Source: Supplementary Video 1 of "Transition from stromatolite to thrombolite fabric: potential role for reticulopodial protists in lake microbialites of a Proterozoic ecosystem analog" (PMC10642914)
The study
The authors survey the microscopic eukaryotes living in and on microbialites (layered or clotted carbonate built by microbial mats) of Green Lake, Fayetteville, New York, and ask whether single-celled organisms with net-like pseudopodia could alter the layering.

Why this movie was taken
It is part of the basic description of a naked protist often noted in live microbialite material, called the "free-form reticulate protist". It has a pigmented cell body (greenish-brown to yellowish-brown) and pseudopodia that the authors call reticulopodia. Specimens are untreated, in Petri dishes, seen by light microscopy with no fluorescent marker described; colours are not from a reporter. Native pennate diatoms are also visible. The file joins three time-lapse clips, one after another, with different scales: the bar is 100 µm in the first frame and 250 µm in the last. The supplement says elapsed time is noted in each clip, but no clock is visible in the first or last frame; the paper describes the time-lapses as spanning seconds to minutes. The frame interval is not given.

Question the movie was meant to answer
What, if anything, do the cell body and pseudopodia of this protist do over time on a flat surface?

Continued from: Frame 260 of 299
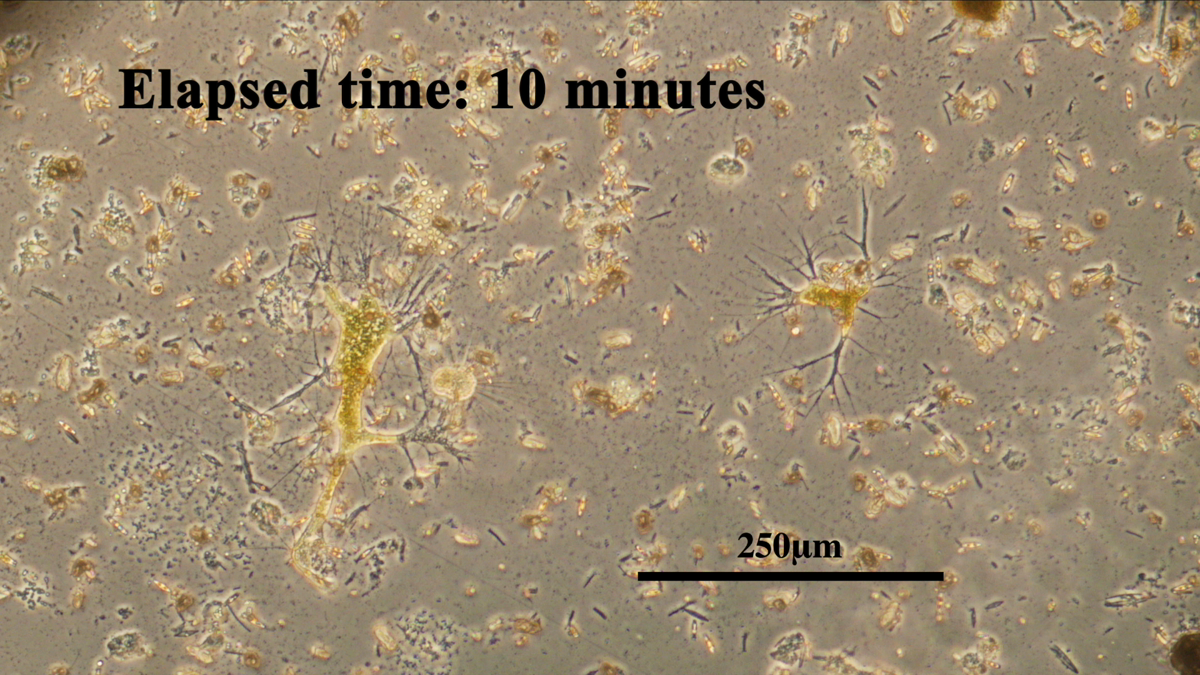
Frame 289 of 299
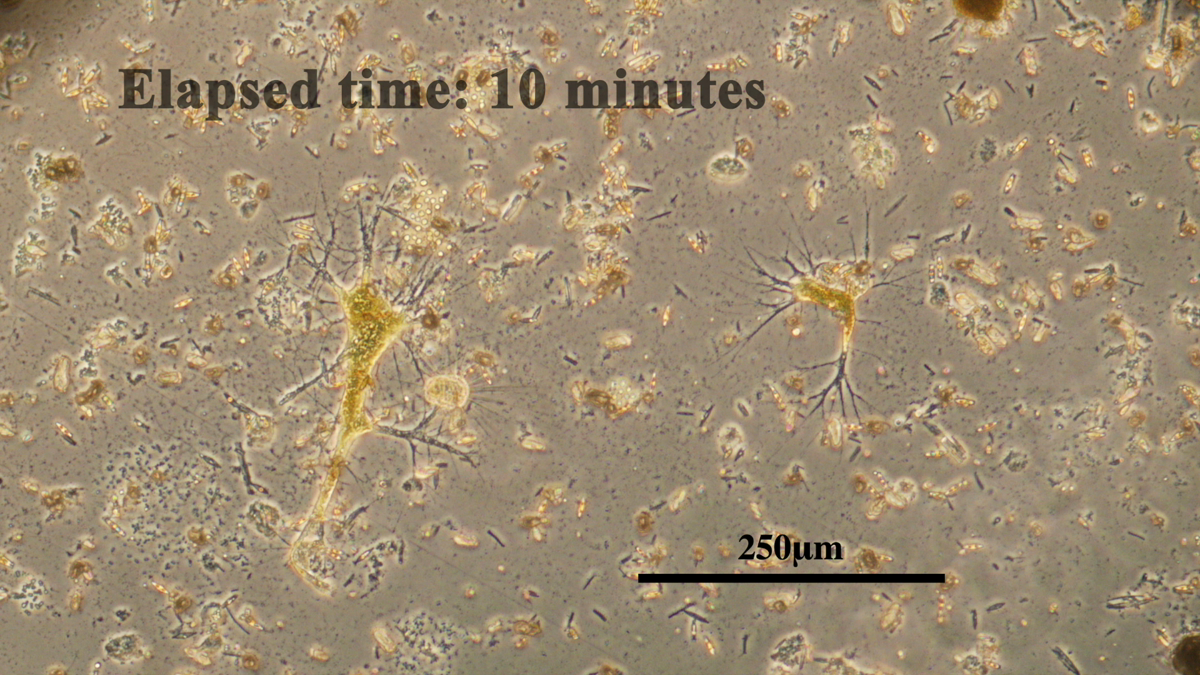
The larger protist keeps pushing its body toward the upper fringe while switching its leading lobe and letting go on one side. The left-hand lobe that had just filled drains to a thin, pale strand, while the upper body broadens into a granular triangle and a middle lobe moves up roughly 15 µm. The pigmented mass as a whole goes about 10 µm farther forward, so changing the lead does not stop the advance. Above the middle lobe, loose fringe strands gather into one dark, forked stem, probably by zipping, perhaps making the next track for filling.

A dark strand on the left pulls free of its particle clump, and the last fine branches of the withdrawn left-hand trunk disappear. The side arm loses most of its pigment, shrinking to a short base with a straight dark branch, and the lower trunk slims further. It still reaches its clump, so the rear is only partly released.

The smaller protist withdraws its upper trunk to a fine remnant, abandoning the clump there, while the opposite stem fills slightly and opens into a wider spray of forks.

The pale neighbour rounds up again and sits roughly 10 µm closer to the side arm, so its flattening was reversible; it is not engulfed.

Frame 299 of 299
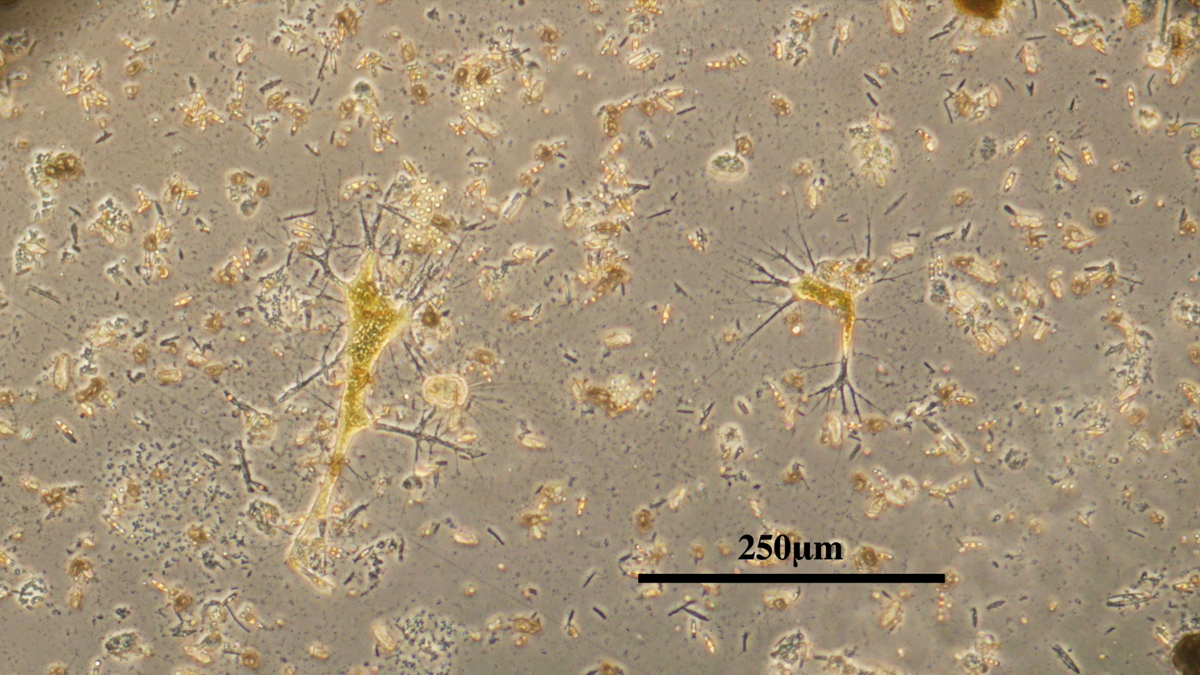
The larger protist fills the dark, forked stem that had gathered above its body, bearing out the suggestion that this bundle would be the next track. Its middle lobe advances roughly 20 µm into the stem's base as a tapering, pigmented cone, while the fine forks gain no clear reach. The upper body narrows slightly and its right-hand corner pales, so neighbouring cytoplasm has probably streamed into the new lead. The lower trunk still reaches its clump, yet the pigmented body now lies about 50 µm from where the clip began, more than half its original length. The cell has therefore moved its mass forward while keeping one rear tether.

The smaller protist draws its lower forks closer together and moves their branching point slightly outward, consistent with more zipping; its pigmented body has shifted about 25 µm over the clip. The pale neighbour dents slightly again without being engulfed.

This happens in one step, then holds. The clip contains eleven exposures, so if the caption covers it each step is about a minute. The movie shows remodelling and net movement of the pigmented body, largest in the second clip, but no clear feeding or altered layering.

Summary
This naked protist reshapes and relocates by moving pigmented cytoplasm among attached pseudopodia. Thin branches explore, some later fill into trunks, and other trunks drain, withdraw or merge. Streaming is inferred, because each exposure is held for several frames and flow is not visible.

Times are frame numbers. The clips hold 9, 15 and 11 exposures, so captions read as durations give one exposure per 15 seconds, 1 minute and 1 minute. In the first clip (frames 1–99, 2 minutes), the longest pseudopodium extended about 10 µm by frame 61, fine branches rearranged, and the body slid about 10 µm toward its lower trunk. In the second (frames 100–189, 14 minutes), the cytoplasm formed a network without a compact body. Its rear drained and was reeled in by frame 178, while arms advanced on other sides, including more than 100 µm along the groove by frame 170. From frame 178, two fronts pulled apart without separating. In the third (frames 190–299, 10 minutes), two individuals traded arms. The larger moved its body about 50 µm toward its upper fringe, with its lower trunk still attached to a clump; the smaller shifted about 25 µm.

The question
The movie partly answers the question. Both body and pseudopodia change and move. Fine branches rearrange beside a slowly sliding body (frames 1–99), and body cytoplasm can be drawn into a network, break and merge connections, and relocate (compare 100 with 170). Arms fill and drain reversibly in the third clip (frames 210–299).

Net movement is largest in the second clip, where the centre of the pigmented cytoplasm travels roughly 130 µm, about 9 µm per minute; bodies in the other clips move about 2.5–5 µm per minute. These rates depend on the caption reading. The network is often tree-like, with closed loops clearest at frame 100. Mechanism and streaming speed remain unresolved. Feeding is not visible, most diatoms stay put, and a bare dish cannot show whether these cells alter microbialite layers.

The behaviour resembles vampyrellid amoebae such as Leptophrys, which change outline continuously, form networks, stretch and retract sticky tails, and eat algae including diatoms (PMC3280292). That is a comparison, not an identification.

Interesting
1. Thin, dark branches sometimes become trunks: pigment filled one between frames 118 and 146, another by frame 178, and a newly bundled stem at frame 299. They may be tracks that guide cytoplasm. I am fairly confident of the sequence, less of guidance, since other branches never fill. Test with fast imaging, tubulin and actin labelling, and inhibitors of each.

2. A cross-strand shortened and its junctions merged into a V before the rear withdrew (frames 148–178). In cultured axons, adhesion zips strands together and tension opposes it (PMC5478281), so slackening of the draining rear could let strands zip; contraction of the cross-strand is the alternative. I am moderately confident of merging, not of the force. Test by laser-cutting strands and measuring recoil, or by varying surface adhesion.

3. Diatoms enclosed by loops were left in place as the rear retreated (frames 100–170). Contact may serve anchorage or sampling, with feeding selective or slower than these clips. I am confident most stayed put, but ingestion could be missed. Test with fluorescent prey and beads, longer recordings, and starved versus fed cells.

